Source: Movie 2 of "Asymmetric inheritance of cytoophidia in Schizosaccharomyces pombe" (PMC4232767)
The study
The authors tag the metabolic enzyme CTP synthase, which makes the nucleotide CTP, in Schizosaccharomyces pombe and examine its distribution in fixed and living cells. In other organisms this enzyme can assemble into filaments called cytoophidia.

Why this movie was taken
It is part of the live imaging of the tagged enzyme over a short period. A group of rod-shaped cells expresses CTP synthase-YFP from its own promoter at its own locus; the tagged protein is the cell's only copy. Cells were grown at 32°C in rich medium and imaged in a glass-bottomed dish by confocal microscopy (63× objective). Single panel, grey scale: brighter means more CTP synthase-YFP. No nuclear or cell wall marker is described. Recorded about every 5 s for 10 min; this file has 40 frames, so frames are probably about 15 s apart. Clock at top left; scale bar 10 µm.

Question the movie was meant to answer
How does CTP synthase-YFP behave within living cells over ten minutes, and does its position or shape change?

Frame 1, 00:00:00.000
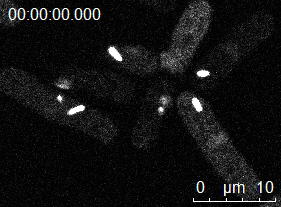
These fission yeast cells keep CTP synthase in two forms, a dilute pool spread through the cell and a few dense assemblies. The enzyme makes CTP from UTP, using ATP and glutamine, and so supplies RNA and phospholipid synthesis. In other organisms its tetramers stack into filaments that bundle into cytoophidia, and assembly can alter activity or store enzyme. Because every CTP synthase molecule here carries YFP and is made at its native level, the signal should follow the whole pool, provided the tag does not itself promote assembly.

At the start, four compact rods about 1.5 to 2 µm long already stand far above the faint haze that outlines the cells, so assembly has occurred before filming. One rod lies obliquely across a long cell and another sits near a cell end, so they share no common alignment with the cell axis. Smaller dots and two hazy patches may be short assemblies, or rods tilted or out of focus. The cell with the brightest haze shows no rod, perhaps because its enzyme is unassembled, or because its rod lies outside this optical section. Without a nuclear marker, nucleus and cytoplasm cannot be separated. The next ten minutes will test whether these assemblies stay anchored, drift, or change shape.

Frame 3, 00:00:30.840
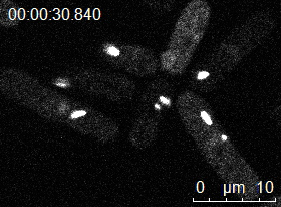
The CTP synthase rods are not anchored: they swivel and shift inside cells that stay put. The rod near the end of the long lower right cell barely advances in the first 15 s, then travels about 1.7 µm along the cell in the next 15 s. In the neighbouring cell above it, the rod swings through about 70° across the cell's long axis and most of the way back, with little net travel. Such reversals fit thermal jostling in crowded cytoplasm. Pushing, flow or motor transport could contribute, since other work in this species links active transport of cytoophidia to the myosin V Myo52 (PMC11432437).

Assemblies also probably move in depth. A hazy patch sharpens into a short rod, a dot in the leftmost cell blurs, and a dot appears beside a diffuse patch in the lower right cell. Focus explains these opposite changes more simply than assembly and disassembly within 15 s, and supports reading the hazy patches as out-of-focus structures. The upper left rod's shortening, with a faint halo, probably reflects tilting. No fusion or breakage is visible.

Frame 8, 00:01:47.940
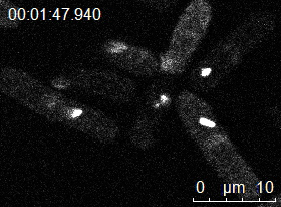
The CTP synthase rods keep tumbling but now stay within about 1 µm of where they were, so rotation outpaces net travel. The rod in the lower right cell lies along the cell until 0:46, tips about 30° to one side, swings to about 45° on the other side within 15 s, returns to lengthwise by 1:32 and is oblique again by 1:47. The one in the upper right cell reorients just as often. These reversals favour random jostling of rods that are not tightly tethered, perhaps caged by surrounding cytoplasm or organelles.

Smaller assemblies probably cross the thin optical section: one dot shows briefly in the left long cell, another for two frames in the upper right cell, and the lower right cell's dot vanishes. The upper left rod spreads as it dims, as expected for defocus, though partial disassembly cannot be excluded. The brightest-haze cell's end patch sharpens briefly, so that cell probably does hold an assembly outside the section. The central pair stays close without fusing, possibly kept apart by a barrier such as the nuclear envelope.

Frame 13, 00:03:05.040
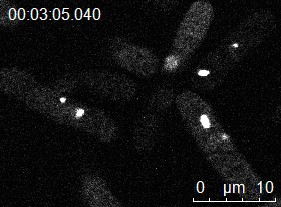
Three of the long cells now show two CTP synthase assemblies each, a large rod plus a smaller dot about 2.5 to 5 µm away. The dots sharpen in the left and lower right cells at 2:34, and in the upper right cell at 3:05. Each appears near mid-cell where a hazy patch lay before, so it probably moved into the optical section rather than forming anew. Interphase fission yeast nuclei sit near mid-cell, and other work has found both nuclear and cytoplasmic cytoophidia in this species (PMC11432714), so the dots may be nuclear, but no marker shows this.

The brightest-haze cell does hold an end assembly: it sharpens at 2:18, blurs, brightens at 2:49 and blurs again. The central pair and upper left patch fade, the latter leaving only haze; defocus is likely, dissolution not excluded.

The large rods keep turning in place; the lower right one swings far across the cell by 2:34 and most of the way back toward lengthwise by 2:49. No rod fuses or splits. A cell newly visible at the bottom probably drifted or settled into the section.

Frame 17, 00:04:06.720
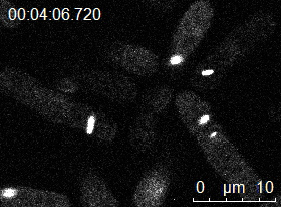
The rods' apparent length mostly reports their tilt, as the left cell shows best. Its CTP synthase assembly looks like a compact spot until 3:35, then within 15 s becomes a rod about 2 µm long. Growth that fast would need abrupt recruitment of enzyme, and the haze shows no obvious drop, so a rod standing on end probably tipped into the section. It then swings crosswise while shifting about 1.5 µm toward the cell end, mostly in the last 30 s, so the caging is loose.

The small dots are probably persistent bodies. The upper right one vanishes for two frames and returns at 3:51 in nearly the same place, and the left one blurs and resharpens. The lower right dot reappears about 1 µm closer to its large rod, without fusing.

The brightest-haze cell's end assembly now stays in view, so a dilute pool coexists with substantial assembly. Two cells appear at the bottom between 3:20 and 3:35, probably settling in; one already carries a bright assembly.

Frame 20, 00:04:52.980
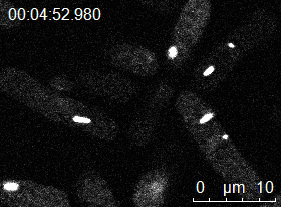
The left cell now gives the clearest evidence that the CTP synthase rods tumble in three dimensions without taking apart. Its rod lies crosswise at 4:22, shrinks to a compact spot at 4:37, and by 4:52 lies roughly along the cell at its former length of about 2 µm. Losing and exactly rebuilding that much polymer in 30 s is unlikely, so the rod probably stood on end and fell over. It also drifts back about 1 µm toward mid-cell, undoing its earlier approach to the cell end, as expected for random motion rather than directed transport.

In the lower right cell, the dot and large rod come within about 2 µm, then lie about 3 µm apart after the dot disappears for one frame. Nearness alone does not cause fusion here. The dot now sits near the cell margin, but its sharp sightings so far all fit one arc of about 1.4 µm radius. Nuclei in this species measure about 1.1 to 1.4 µm in radius (PMC1993828), so the dot may be riding along the edge of the nucleus. The upper right dot resharpens from haze, again consistent with a persistent body crossing the section.

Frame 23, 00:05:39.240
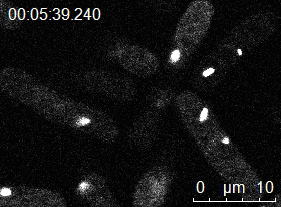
The left cell's CTP synthase rod keeps tumbling, and this interval seems to catch it partway out of the section. It lies lengthwise until 5:08 and swings obliquely across the cell by 5:23, still about 2 µm long. By 5:39 it is dim and blurred with one end brighter than the other, which fits tilting or sinking; loss of enzyme from one end is possible but less likely. The lower right rod shows the reverse, blurring to a compact patch at 5:23 and reappearing as a nearly upright rod 15 s later.

The upper right cell's dot looks slightly elongated and changes orientation, so it is probably a short rod. It moves about 1 µm by 5:08, then stays put. The lower right dot barely moves until 5:23, while its partner turns, so the two are probably not rigidly linked.

A dot shows near mid-cell in the left cell only at 5:23, and a bottom cell's end assembly appears at 5:39, both probably by entering the section. No fusion or breakage is visible.

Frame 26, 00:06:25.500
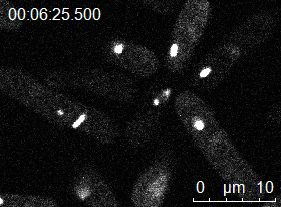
CTP synthase assemblies that had faded to haze now return, which weakens dissolution as the reason they faded. In the upper left cell, a patch reappears at 5:54, sharpens at 6:10 and is a compact bright body by 6:25. The central pair returns one member at a time, still about 2 µm apart and unfused. Re-entry into the optical section explains this best, although gradual reassembly at the same sites cannot be excluded. The left cell's rod also recovers its sharp outline and length of about 2 µm, so its earlier dimming was probably tilt or sinking, not enzyme loss.

In the lower right cell, the large rod blurs, then becomes a round spot, probably tipped on end, about 1.1 µm closer to mid-cell. Its partner dot vanishes between 6:10 and 6:25, having been over 4 µm away, so defocus is likelier than fusion. The upper right dot blurs while the left cell's dot sharpens, so a single focus shift across the field cannot explain every change.

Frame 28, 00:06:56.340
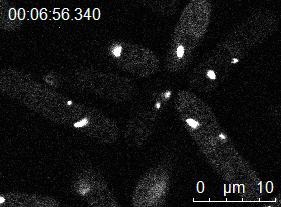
The lower right cell now argues strongly against fusion of its two CTP synthase assemblies. The small dot that vanished by 6:25 is back at the cell margin by 6:40, about 4 µm from the large rod, and stays there, so it probably just left and re-entered the optical section. The large rod, a round spot at 6:25, lengthens obliquely over the same 30 s, as expected if a rod standing on end tipped back toward the section.

The left cell's dot disappears at 6:40 and a dot returns about 1.6 µm away, while its rod only turns and shifts slightly. If it is one body, the two move independently, and the smaller one may travel faster because it meets less drag. In the upper right cell, the rod holds its orientation until 6:40, then turns and looks shorter, probably by tilting, as its dot sharpens from haze. One of the central pair fades and returns near the same place, still separate, making dissolution and rebuilding less likely.

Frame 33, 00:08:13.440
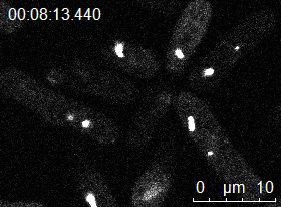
The small CTP synthase dots appear to be riding round the edge of the nucleus. In the lower right cell, the dot moves about 1.8 µm along the margin by 7:11, pauses until 7:42, then rounds to the opposite side, about 2 µm in 30 s. All its sharp sightings so far fall within about 0.1 µm of one circle 2.7 µm wide near mid-cell, and the upper right dot keeps as closely to one of 2.4 µm. Nuclei here are about that size in other work (PMC1993828), so crossing the cell does not exclude the nucleus. The dots probably sit against the nuclear envelope, on its inner or outer face; when one rolls above or below the section it would become the haze seen inside the circle.

The lower right rod keeps its place within about 1 µm, outside the circle, swinging crosswise by 7:11 and then back toward the cell axis. In the upper right cell, the dot comes within about 2 µm of its rod, disappears for two frames and returns over 4 µm away on the circle's far side, so they probably did not fuse. The left rod shrinks to a compact spot, again likely by tilting.

At the bottom, a hazy patch gives way to a bright rod within 15 s, while the central pair fades. Movement through the section explains both better than rapid assembly or loss.

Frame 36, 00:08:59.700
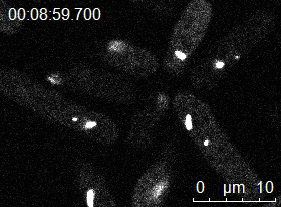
A large CTP synthase rod can travel as quickly as the dots, but it stops outside the dot's territory. In the upper right cell, the big rod shifts about 1.3 µm within 15 s, slows, then drifts further toward its dot, which jitters by about 1 µm along the same nucleus-sized circle. Their gap falls from about 4.5 to 2.4 µm without contact, and the rod ends up close beside the circle without entering it, as expected if the nuclear envelope blocks it. The uneven steps still suit random motion in a loose cage, though a brief active push is possible.

In the lower right cell, the dot goes about 1.2 µm further round its circle by 8:28, which brings it nearer its rod, then nearly stops; the rod rounds up and lengthens again, probably by tilting.

The upper left cell's rod lies obliquely, about 2 µm long, at 8:44 and is a broad haze 15 s later. Sinking out of the section explains this better than abrupt disassembly. Rods elsewhere stay sharp, so the whole field has not lost focus. The central pair resharpens once, still separate, then fades again.

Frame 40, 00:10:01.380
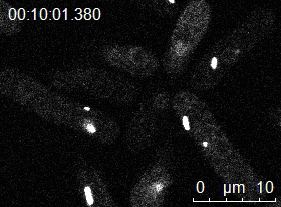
The CTP synthase rods end the ten minutes as they began, as mobile, persistent bodies that change place and orientation much more than form. In the lower right cell, the rod rocks through a modest angle at a steady length near 2 µm, and its dot barely moves, still on its nucleus-sized circle. The left cell's dot vanishes at 9:15, returns as haze by 9:30 and is sharp near the opposite cell margin by 10:01, about 2 µm away, while its rod stays put and remains separate. The upper right dot returns faintly after three frames, again on its circle, so it too probably escaped fusion as its rod drifted off. Rods and dots on opposite sides of the nuclear envelope could not merge, which may be why they never do.

The brightest-haze cell's assembly turns twice, dims at 9:45 and is only haze by 10:01. The upper left patches and central pair fade too. Sinking out of the section is likeliest, but the movie ends before they return, so dissolution remains possible. No growth, breakage or fusion is convincingly seen, which suggests that any remodelling of these assemblies is slower than ten minutes.

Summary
CTP synthase exists in these fission yeast cells as a dilute pool and as dense rods and dots. Because the tagged enzyme is the cell's only copy, both report the native pool, although YFP could influence assembly. Rods near 2 µm long are present at 0:00, so assembly preceded filming. They turn continually, and by 10:01 the large rods of the left, lower right and upper right cells lie about 2 to 3 µm from their starting places. The reversals fit random jostling in a loose cage, with active forces not excluded. The small dots of the lower right and upper right cells instead keep to the rim of a mid-cell circle about 2.5 µm wide, probably the edge of the nucleus, which their rods never enter. The left rod looks compact at 3:05 and 4:37 but is full length again by 4:52, so it probably stood on end. Assemblies also fade and return: the upper left body and central pair are faint or hazy at 5:39 and bright by 6:56, probably re-entering the optical section. Rod and dot stay separate in three long cells. Some bodies are faint again at 10:01, so slow dissolution remains possible.

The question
The movie answers this partly. It clearly shows CTP synthase assemblies moving: compare the left and lower right rods at 0:00, 6:56 and 10:01, and the lower right dot on opposite sides of its cell at 6:56 and 10:01. Apparent shape also changes, between rod, oval and spot, but the recovery of length suggests tilting rather than remodelling. No growth, breakage or fusion was convincingly seen. A single optical section cannot exclude small length changes, or dissolution of bodies that never returned. The dots' paths point to the nucleus in two cells, but without a nuclear marker the movie cannot say whether they lie inside the envelope or against its outside, and it does not separate thermal from active motion.

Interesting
First, three long cells each show one large rod and one small dot, clearest at 3:05. In the lower right and upper right cells, the dot's sharp positions over the whole movie fall within about 0.1 µm of a circle 2.7 and 2.4 µm wide, matching the nuclear size reported for this species (PMC1993828), while the rods follow no such circle and stay outside. Other work finds both nuclear and cytoplasmic cytoophidia here (PMC11432714), so a cytoplasmic rod and a nuclear dot, kept apart by the envelope, is my best reading. The circular path is fairly certain, its side of the envelope is not. A nuclear envelope marker with fast z-stacks would test this.

Second, in the left cell the dot's range and the rod both shift about 2 µm toward the same cell end between the first four and the last three minutes. The nucleus may have moved and the rod with it, since microtubules can push nuclei in this species (PMC8015250), or the two may have drifted separately. Confidence is low. Tracking a nuclear marker with and without microtubule or actin inhibitors would help.

Third, haze differs between cells and is brightest in one that also holds an assembly. Cells may differ in total enzyme or in the fraction assembled. I am moderately sure, since focus contributes. Whole-cell z-stack quantification against cell length and cycle stage would separate these.

